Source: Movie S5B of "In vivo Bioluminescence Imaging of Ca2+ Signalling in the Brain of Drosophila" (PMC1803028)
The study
The authors express the calcium reporter GFP-aequorin in chosen brain structures of living Drosophila, expose the brain, load it with coelenterazine, and count emitted photons continuously without excitation light, while applying drugs in the bath.

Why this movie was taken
It is one of two example recordings of the mushroom body lobes on one side of the brain, with nicotine (100 µM in the methods) as the stimulus. The OK107 driver puts GFP-aequorin in all Kenyon cells. Left: GFP fluorescence, a reference image of the anatomy showing the vertical and medial lobes. Right: calcium-induced bioluminescence, pseudocoloured at 1-6 photons/pixel; more photons mean more calcium, and scattered single pixels can be background. Each frame sums 90 s of light and is shifted by 5 s, so neighbouring frames overlap heavily. The printed clock runs 0 to 695 s; whether 0 is exactly nicotine application is not stated for this movie. 20× objective, no scale bar.

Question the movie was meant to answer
After nicotine, where in the lobes does calcium-dependent light appear, when, and does its distribution change over time?

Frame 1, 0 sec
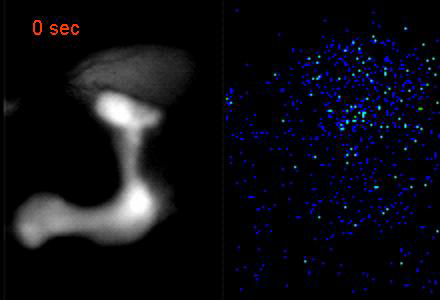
The system is the mushroom body, the fly's olfactory learning centre, built from Kenyon cells. Their cell bodies and calyx dendrites lie at the back of the brain, and their axons run forward through the peduncle, then branch into vertical (α, α′) and medial (β, β′, γ) lobes. GFP outlines the vertical lobe with its swollen tips, the bright junction where the lobes diverge, and the medial lobe reaching toward the midline. The dim dome beyond the vertical tips is probably out-of-focus calyx and cell bodies.

In other work, projection neurons excite Kenyon cells through nicotinic receptors in the calyx, and nicotine lights the calyx and cell bodies first, the lobes slightly later (PMC4596083). The companion recordings show this primary response as an intense calyx burst, followed minutes later by a second, delayed response in the lobes. The question here is whether the lobes then respond together or in separate places and phases.

At present calcium-dependent light is weak. Photons are mostly single counts, loosely scattered over the dome, with a modest cluster at the vertical tip farther from the midline; the junction and medial lobe barely exceed background. No primary burst fills the dome, so this 90 s sum probably falls outside the primary response, in a quiet interval with slightly raised calcium in the dome and that tip.

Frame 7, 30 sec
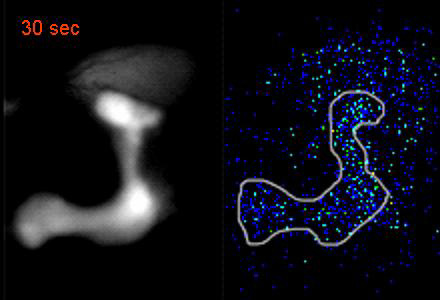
The Kenyon cell axons have begun a calcium response that involves both lobe branches. Aequorin light, at first concentrated modestly at the vertical tip farther from the midline, strengthens there and along the vertical shaft from about 10 to 15 s. It appears at the medial lobe's far end by 15 s, then builds through the junction and proximal medial lobe by 20 to 30 s, until the photons trace the lobes inside the authors' outline. The dome gains only slightly and stays much dimmer than the lobes.

Each 90 s sum still contains mostly earlier, quiet time, so the underlying rise is probably sharper than it looks. The medial end lights up before the stretch leading to it fills in, which argues against a simple slow wave travelling outward from the junction, though counts are low.

Nicotine arriving now should light the calyx and cell bodies first (PMC4596083); lobes rising beside a dim dome instead fit the delayed lobe response of the companion recordings. There, thapsigargin, which empties calcium stores of the endoplasmic reticulum, blocks that response. Store release in the axons therefore probably contributes, although entry through channels may add to it. Adult γ axons lack a vertical branch, so α′/β′ or α/β cells must be active.

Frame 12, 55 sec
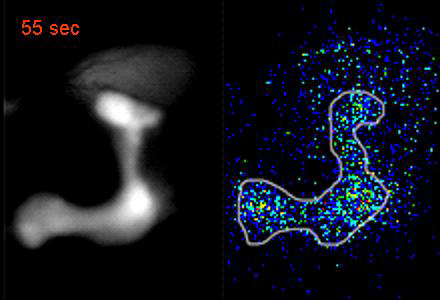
The Kenyon cell calcium response is growing and its balance is shifting, from the vertical lobe toward the junction and the far end of the medial lobe. Aequorin light gathers at the junction by about 40 s. By 50 to 55 s both sites contain many multi-photon pixels, while the vertical shaft and the tip farther from the midline gain less, and the stretch of medial lobe between the two sites stays sparser. The dome roughly doubles from its faint start but remains dim.

Reporter amount alone does not explain this pattern: the vertical tip nearer the midline, among the brightest structures in GFP, stays nearly silent, while the dimmer neighbouring tip responds. At the junction, though, many axons stacked in depth could add to the signal.

The two vertical tips probably belong to different Kenyon cell classes, so one class is responding before another. A vertical branch plus two separate medial foci resembles the pattern the authors label α′/β′ at the start of the delayed response in their other recording, so these are probably mainly α′/β′ axons. The continued gain in overlapping 90 s sums means newly added light exceeds what drops out, which fits ongoing calcium release or entry better than one brief early burst.

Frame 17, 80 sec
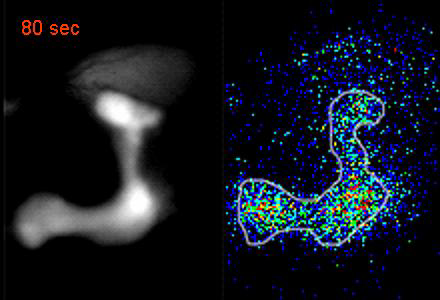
The Kenyon cell axons are still in the rising phase, and the response both intensifies at its two maxima and fills the medial lobe between them. Aequorin light at the junction and the far medial end climbs through 65 to 75 s, until both hold many pixels near the top of the scale. The stretch between them stays weaker but grows proportionally faster, roughly doubling between 55 and 80 s. The vertical shaft and the tip farther from the midline gain more modestly, the tip nearer the midline remains nearly silent, and the dome creeps upward.

The two maxima stay in place, so fixed axon compartments probably keep releasing or admitting calcium, rather than a wave moving along the lobe. The medial filling may mean that another medially projecting set of axons is joining the first. Aequorin emission is known to rise more steeply than calcium itself, so the real contrast between compartments may be milder than it appears.

One qualification to the earlier notes: a constant elevated emission would also make a 90 s running sum climb for 90 s, so calcium may already be on a plateau.

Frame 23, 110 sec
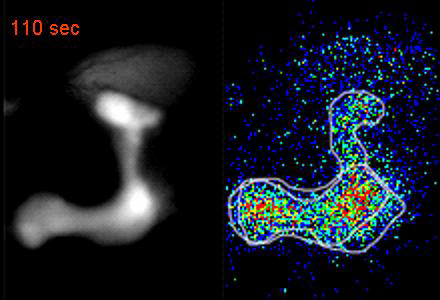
The Kenyon cell axons now show a response dominated by the junction and medial lobe, while the vertical branch is slowing toward a plateau. Between 80 and 110 s, high-count aequorin pixels thicken into dense cores at the junction and far medial end, and the stretch between them fills in, making a nearly continuous medial band. The vertical shaft and the tip farther from the midline still gain a little, mostly before 100 s. The dome is dim but continues its slow climb.

Such divergence could reflect different Kenyon cell classes or branch-specific regulation. Classes are the likelier reading: adult γ axons are medial only, and in their other recording the authors label a medial-only pattern γ, following α′/β′. Their second contour here, around the junction and medial lobe without the vertical branch, probably marks the same γ-like step; it does not show tissue spreading. The two steps overlap heavily, because each sum holds 90 s. Medial light may be on a plateau, since steady emission would only now stop raising the sum.

A faint cluster also appears near the midline, beside a weak GFP spot that could be the opposite mushroom body's vertical tip.

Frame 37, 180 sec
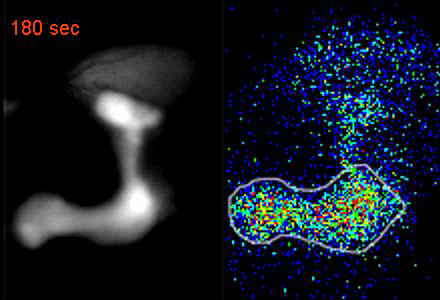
The Kenyon cell axons pass the peak of the medial, γ-like step and begin to recover, while the posterior part of the mushroom body stays on a slow rise. Aequorin light at the junction and far medial end is densest until about 135 s; the stretch between them peaks slightly later, near 140 to 150 s. High-count pixels then thin out, and by 180 s light is spread evenly along the medial lobe. The vertical shaft and the tip farther from the midline hold until about 145 s, then fall by roughly a third and a quarter. Disappearance of the contour enclosing the vertical branch supports reading the remaining one as the longer-lasting medial component.

A falling running sum means emission is now weaker than 90 s earlier, though not absent. Calcium pumping out of the cytosol, exhaustion of internal stores and closure of release or entry channels could all contribute; aequorin consumption could exaggerate the fall.

The dome has brightened gradually throughout, about fivefold from its faint start, and is still rising as the lobes dim. Calcium is therefore probably increasing slowly in calyx or cell bodies, although the out-of-focus depth blurs the source. The midline cluster has faded.

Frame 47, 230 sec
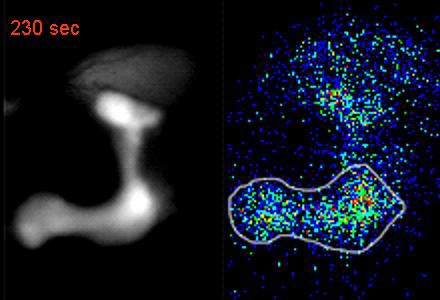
The Kenyon cell axons keep recovering in the medial lobe, but the vertical tip nearer the midline, almost silent until now, becomes active. Aequorin light thins steadily along the medial lobe, while the junction stops falling at about 215 s and keeps a small dense core. In a sum from which the earlier bright period is dropping out, that levelling means fresh emission there, not only slow clearance.

From about 200 s a compact cluster appears at the nearer tip, and by 230 s it contains high-count pixels. The vertical shaft fades further before levelling, and the neighbouring tip, active in the first step, changes little. In a falling background, a rising 90 s sum means new calcium-dependent emission.

Adult γ axons do not enter the vertical lobe. Since the tip farther from the midline led the α′/β′-like step, the nearer tip probably holds α terminals, a third Kenyon cell set starting as the γ-like step declines. Their delay may reflect slow triggering of release from internal stores, or late input from other neurons. Overlapping posterior tissue remains possible, although the dome has stopped gaining and its light stays diffuse.

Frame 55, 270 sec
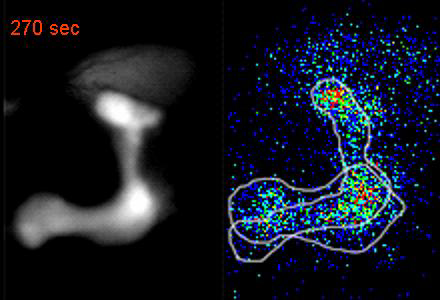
The Kenyon cells are entering a third step of calcium activity, centred on the vertical lobe tip nearer the midline and on the junction, while the medial, γ-like response continues to decay. Aequorin light at that tip condenses into a dense high-count core between about 250 and 270 s. The junction core also strengthens from about 250 s. The shaft between them stays sparse, the far medial end thins further, and the dome fades slightly, making out-of-focus posterior tissue a less likely source for the tip.

A new authors' contour, present from 260 s, joins the vertical lobe, junction and a slender medial branch, a shape suggesting α/β axons, whereas the older medial contour resembles the γ lobe. The companion recording is labelled in the same order, α′/β′, then γ, then α/β, so an α/β-like set is probably now being recruited. The new contour's far medial tip remains sparse, however, so these frames do not yet show a matching β-lobe response.

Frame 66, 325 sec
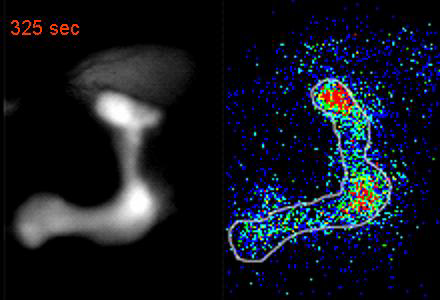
The Kenyon cells now run the third, α/β-like step along the vertical lobe, the junction and a slender medial branch. The high-count aequorin core at the vertical tip nearer the midline widens steadily. Its growth since about 200 s has outlasted the 90 s window, so emission itself kept rising rather than stepping to a plateau. The junction strengthens, and the vertical shaft fills in from about 260 s.

Medial light redistributes: the broad upper part of the far end fades, while the lower part gains photons from about 280 s and has more than doubled by 325 s. This updates the previous note: a medial counterpart is now appearing, some 75 s after the vertical tip began, and the older contour is gone.

The match to the remaining contour strengthens the α/β reading, with γ axons probably recovering. If these are branches of the same axons, the late, weak medial signal suggests branch-specific calcium release or entry, although the vertical tip's greater reporter content and aequorin's steep response could exaggerate the difference.

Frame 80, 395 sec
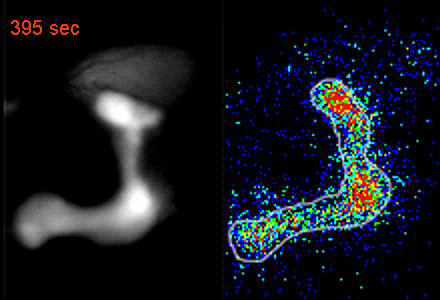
The Kenyon cells bring the whole α/β-like pattern up together: the slender medial branch now responds strongly and the junction intensifies, while the vertical tip, which led, stops gaining at about 330 s and holds. Aequorin light at the junction thickens into a dense core by 360 to 370 s, then roughly holds. Multi-photon pixels build along the medial branch and into its end, which doubles its light over this interval, although its extreme tip stays sparse. In the vertical lobe, high counts thin slightly at the outer tip and extend into the upper shaft by 385 to 395 s.

The medial branch is therefore delayed as well as weaker, so the branch-specific difference proposed earlier may be partly one of timing. A lag of tens of seconds is far too slow for spike conduction; staggered recruitment of axons, or slow local release from internal stores, calcium entry or neuromodulation, is more likely.

The older medial territory outside the contour fades a little further before levelling, and the dome continues to dim, so this step stays largely confined to a probably α/β-like set of axons.

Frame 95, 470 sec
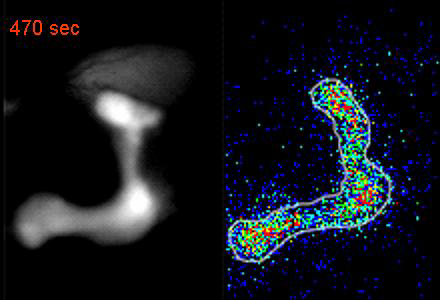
The Kenyon cells are shifting the α/β-like step toward the medial lobe: the vertical tip and junction recover while the slender medial branch reaches its strongest response. High-count aequorin pixels thin in the vertical tip from about 395 s and at the junction mainly after 430 s. The shaft follows the tip late, still gaining until about 415 s in its upper part and 440 s in its lower part before it falls. Meanwhile the medial end condenses into a dense core by 445 to 470 s, and light reaches further into its formerly sparse extreme tip.

Emission is therefore falling at one site while rising at another, which a uniform loss of drive or coelenterazine cannot explain. Peaks run from vertical tip to junction to shaft to medial end over more than two minutes, and the junction precedes the adjoining lower shaft, so one simple wave along the axons does not fit. Local store release, channel inactivation and calcium clearance probably run on different schedules in each compartment, or axons of the same class are recruited in turn; aequorin consumption could add to the vertical tip's fall.

The dome keeps fading and the older medial territory stays low and level, so the response remains confined.

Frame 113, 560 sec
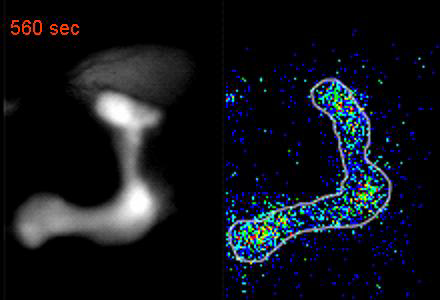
The Kenyon cells are now recovering from the α/β-like step in every branch, including the medial end that peaked last. The vertical lobe and junction continue to decline, with the lower vertical shaft becoming especially sparse. The medial end holds a dense core until about 500 s, then thins. By 560 s the vertical tip, junction and medial end keep only small clusters of multi-photon pixels.

The 470 and 560 s sums barely overlap, so emission really is lower, though still above background. Calcium clearance, together with spent internal stores or channel inactivation, probably explains this; because all branches now fall, coelenterazine or aequorin depletion is harder to exclude than before.

Sparse light persists at a nearly steady low level in the older medial territory beyond the contour. The small midline cluster, seen weakly during the first step, returns by 545 s and clearly strengthens by 560 s, while the surrounding tissue stays dark. It lies beside a faint GFP spot that could be the opposite mushroom body's vertical tip, so that side may be activating on a later schedule.

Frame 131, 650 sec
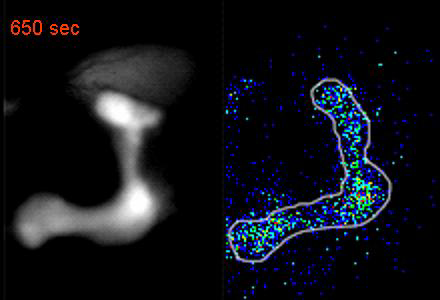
The Kenyon cells continue to recover from the α/β-like step, fastest at the lobe ends and slowest at the junction. Aequorin light at the vertical tip and medial end loses most of its high-count pixels by about 605 to 620 s. The junction holds nearly level until about 635 s and thins only modestly by 650 s, becoming the densest remaining site. The lower vertical shaft, sparse before, holds a thin trail of photons instead of fading with the tip.

The 560 and 650 s sums share essentially no light, so the decline is real. The junction emitted heavily in every step yet lasts longest, which makes reporter depletion a weaker explanation than local differences in calcium clearance or in continuing release and entry. Stacked axons or peduncle fibres could still boost its signal.

The older medial territory stays sparse, with no renewed response. The midline cluster grows until about 605 s, then falls to less than half by 650 s. This separate rise and fall, while the imaged lobes only decline, makes it probably real emission, perhaps from the opposite mushroom body.

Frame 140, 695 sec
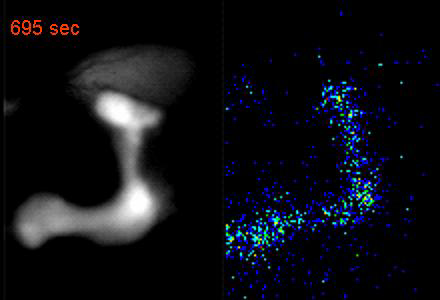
The Kenyon cells let the α/β-like step subside almost everywhere, and the junction, which had held out longest, now joins the decline. Its aequorin core loses most high-count pixels between about 660 and 690 s, leaving a small cluster no longer clearly brighter than the medial end. The vertical lobe and the proximal medial stretch thin too. Calcium clearance has probably caught up with weakening release or entry, although reporter consumption may contribute.

Recovery is incomplete: residual photons still trace the vertical lobe, junction and slender medial branch more clearly than at clock 0. Since depletion could only hide calcium, these axons probably remain above their starting level. The authors' last contour disappears at 695 s, although activity has not wholly ended.

The midline cluster, already falling, is now nearly gone, consistent with a transient.

Overall, these axons responded in three overlapping steps: a probably α′/β′-like one in both branches, a γ-like one confined to the medial lobe, and an α/β-like one that peaked in the vertical tip well before the medial end.

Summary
Kenyon cells receive olfactory input in the calyx and send axons into the vertical and medial lobes. This movie probably shows the delayed lobe response that follows nicotine by minutes, because the intense calyx burst of the companion recordings is absent. Emission was weak at 0 s. It rose from about 10-15 s in the vertical shaft, the vertical tip farther from the midline, the junction and the far medial end (α′/β′-like). By 110 s the vertical branch was levelling while the medial lobe filled into a continuous band that peaked at about 135-150 s (γ-like). As that declined, a third, α/β-like step began at the vertical tip nearer the midline at about 200 s, strengthened at the junction from 250 s, and filled a slender medial branch from about 280 s. The vertical tip peaked near 330 s, the junction near 385 s, the shaft at 415-440 s and the medial end near 460 s. All then declined, the junction last, leaving a residual trace at 695 s. Diffuse light over the dome, perhaps calyx and cell bodies, climbed slowly from the start to about 190 s, then faded. Because each frame sums 90 s, these times are approximate.

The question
The movie answers this partly. Calcium-dependent light appears in both lobes and clearly changes place: 80 s shows the vertical lobe with two medial foci; 135 to 180 s, a medial band; 270 s, a new vertical-tip core; 470 s, the vertical lobe, junction and slender medial branch; 695 s, incomplete recovery. The authors' contours and the labels on the companion recording support the order α′/β′, γ, α/β, although here all Kenyon cells carry the reporter and identity rests on shape. Latency after nicotine is not shown. The cause is not visible either, but in a companion experiment thapsigargin blocks the delayed response, so release from the endoplasmic reticulum is probably required. Sustained opening of nicotinic receptors is a weaker explanation: a one-minute nicotine pulse, at a lower dose, gave lobe responses of only about 55 s (PMC4596083).

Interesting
1. Vertical territory switches: early light uses the tip farther from the midline (80 s), whereas the third step centres on the nearer tip (270 s), which was almost silent before despite its brighter GFP. Separate Kenyon cell classes therefore probably start release at different times. The shift is clear, the identities likely. Class-specific drivers would test them.

2. In the third step, the vertical tip begins about 75 s before the medial branch and peaks about two minutes earlier. Branches of the same axons may regulate calcium separately, or different axons may be recruited in turn. The lag is convincing in this fly, but the companion recording labels α and β together, so it may not be general. Sparse labelling of single Kenyon cells, with knockdown of InsP3 or ryanodine receptors, could distinguish these; in olfactory receptor axon terminals such receptors support a delayed calcium component (PMC3226658).

3. The dome rises about fivefold and peaks nearly a minute after the junction first does, yet ends dimmer than at 0 s. This could be a slow somatodendritic calcium rise, then recovery or reporter depletion. Confidence is low to moderate, given the out-of-focus light. Focusing on the calyx and finally discharging the remaining aequorin would test it.

4. A small midline cluster, perhaps the opposite mushroom body, appears faintly at about 80-160 s and again from 545 s, peaking near 605 s while the imaged lobes decline. The two sides may keep different schedules; imaging both would show it.

